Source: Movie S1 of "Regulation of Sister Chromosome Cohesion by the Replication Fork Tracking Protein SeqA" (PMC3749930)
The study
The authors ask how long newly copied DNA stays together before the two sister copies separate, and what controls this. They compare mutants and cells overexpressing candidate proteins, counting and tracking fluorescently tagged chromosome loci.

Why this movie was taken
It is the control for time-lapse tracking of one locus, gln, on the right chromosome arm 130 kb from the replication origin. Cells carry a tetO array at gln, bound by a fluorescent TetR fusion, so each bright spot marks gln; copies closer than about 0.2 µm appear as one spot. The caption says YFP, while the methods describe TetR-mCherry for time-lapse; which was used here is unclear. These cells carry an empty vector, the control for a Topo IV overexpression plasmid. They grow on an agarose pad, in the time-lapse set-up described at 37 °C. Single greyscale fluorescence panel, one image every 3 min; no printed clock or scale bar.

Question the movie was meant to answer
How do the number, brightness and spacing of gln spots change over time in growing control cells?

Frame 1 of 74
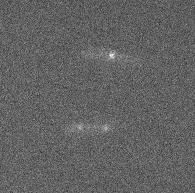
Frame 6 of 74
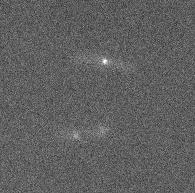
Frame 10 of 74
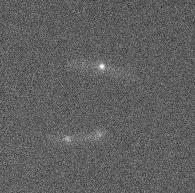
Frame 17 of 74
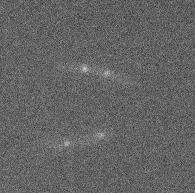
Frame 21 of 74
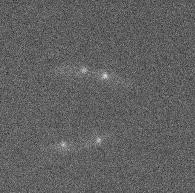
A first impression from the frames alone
Interval from gln separation to division differs at least about twofold between the two cells. In the frames, the upper cell separates gln at 39 to 42 min and its haze breaks at mid-cell at about 78 to 96 min, roughly 35 to 55 min later. The lower cell already has separated copies at 0 min and its halves part only at about 90 to 120 min, so its interval is at least 90 min. Established knowledge: gln is copied within minutes of initiation, and replication plus the period up to division usually takes about an hour or longer in E. coli, more in slow growth. If that holds here, the upper cell's interval is too short for copying to have occurred just before the split. This supports long cohesion independently of spot brightness. Inference: division may follow the replication schedule while release of gln sisters varies widely around it.

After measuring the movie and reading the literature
Sister DNA split-to-division time differs between two cells
In 2 of 2 filmed E. coli mother cells of similar size and growth rate, division came at roughly similar times, but one cell had separated its two copies of a DNA site at least 39 minutes before the other; this fits known cell-to-cell variation, and the cause was not tested.

What is not tested comes first: copying of the DNA was timed in 0 of 2 cells, there is no septum marker, and a strict haze test for division failed its threshold in both. The cause of the difference below is therefore open.

A bacterium copies a DNA site, holds the two copies together, lets them part, and later divides. The first reader saw that the time from parting to division looked at least twofold different in the two mother cells of this control movie, and took this as support for long cohesion.

The difference in parting is clear. The upper cell keeps one gln spot in 13 of 13 frames and has two from frame 15, 42 min; the lower has two from the first frame. Division is softer. The smoothed mid-cell dip puts it at about 78-81 min above and 78-93 min below; sideways displacement of the new ends puts it at about 87-90 and 108 min. The intervals are then 36-51 min against at least 78-108 min. Matched criteria give about twofold or more; mixed criteria only 1.5. The cells started at similar size and doubled in area in 129 and 127 min, so growth rate is not the reason.

The upper spot was probably already two copies. It was 1.8 times each later sister and 1.85 times in the first four frames alone, although peak height gives 1.6 and rises slightly. That implies about 39 min or more of cohesion in this one cell. The paper's population schedule agrees: copying at 15 min, splitting at 41, division at 98 (Fig 2). An 83-min copying-to-division mean leaves 32-47 min for cohesion. This borrows a mean from another medium, so it supports but does not prove.

The wider idea, that division keeps to the replication schedule while release wanders, is not supported by these data: copying-to-division has only lower bounds here. Earlier copying in the lower cell is a live rival, since initiation and termination-to-division times vary widely between single cells and 15% of slow-growing cells are born with separated origins.

The paper gives the averages but none of the figures I opened plots this interval per cell; its Fig 6A traces end at unequal times without explanation. The one other movie ends before division. The nearest paper opened, PMC10657355, already reports wide variation in origin separation. What remains is a two-cell example at gln, with low interest until copying and septation are marked in many cells.

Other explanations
1. The lower cell copied gln earlier relative to division, even in its mother, with normal cohesion in both cells. About 0.35 as main cause. FOR: B and D periods vary widely in single cells (CV 0.7 and 0.6; C 0.16; PMC4680914); 15% of slow-growing cells are born with more than one ori focus (PMC10657355); newborns in Fig 2A average slightly above one gln focus. AGAINST: the upper focus is already bright at frame 1, which narrows but does not remove a copying difference. Not separable from the best reading with these data; both may act.

2. Division mis-scored in diffuse haze. About 0.07 for removing the difference. FOR: strict test not significant in 0 of 2 cells; mixed criteria give only 1.5. AGAINST: two matched criteria agree in direction, and the at-least-39-min split difference does not depend on haze.

3. A second upper focus hidden by focus depth or detection. Below 0.03. FOR: none found. AGAINST: one bright focus in 13 of 13 frames, summed signal nearly kept on splitting (3225 to 3600).

4. TetR array tethering or fork block delaying the upper cell. About 0.05. FOR: 2 of 2 upper daughters show no lasting split by frame 74, with foci 1.3 times the earlier sister value. AGAINST: qPCR found no roadblock with TetR-mCherry (Fig S9), and FISH without an array reproduced high cohesion in parE cells (Fig S10); both are population tests.

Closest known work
Nearest opened: PMC10657355 (passages). Slow-growing E. coli in a mother machine; ori separation averages 27 min after birth with substantial variation between cells, and 15% are born with more than one ori focus. Same: separation of an origin-proximal locus varies widely within one population. Differs: ori, not gln; many cell cycles.
PMC3749930 (source, opened): mean copying, splitting and division times and 26-31 min cohesion for gln; no single-cell distribution.
PMC4680914 (passages): B/C/D 30/78/25 min, CV 0.7/0.16/0.6, doubling 133 min; shows replication-to-division timing itself varies, against a tight schedule; no locus splitting.
PMC8555983 (passages): division in slow growth limited by two processes.
PMC11255300 (passages): oriC-proximal loci split long after replication; population distributions.
PMC8934667 (passages): Topo IV and catenation by Hi-C.
PMC7803763 (abstract only): 10-20 min replication-to-segregation lag.
What is left as new: only one two-cell example at gln, measured relative to division, at matched size and growth.

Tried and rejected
Strict 3-frame haze test with 3-SD line: failed in both cells, so division is given as an estimate. Growth-rate difference: rejected, 129 against 127 min. Repeated frames: none. Daughters as replicates: 2 of 2 lower daughters split, at frames 40 and about 46, soon after birth; 0 of 2 upper daughters show a lasting split by frame 74, at least about 130 min after birth. Suggestive of lineage difference, but overlap, slowing area increase after about frame 46 and falling haze at the end make their divisions unscorable. Topo IV movie as contrast: unusable, no division filmed and unclear foci in early frames.

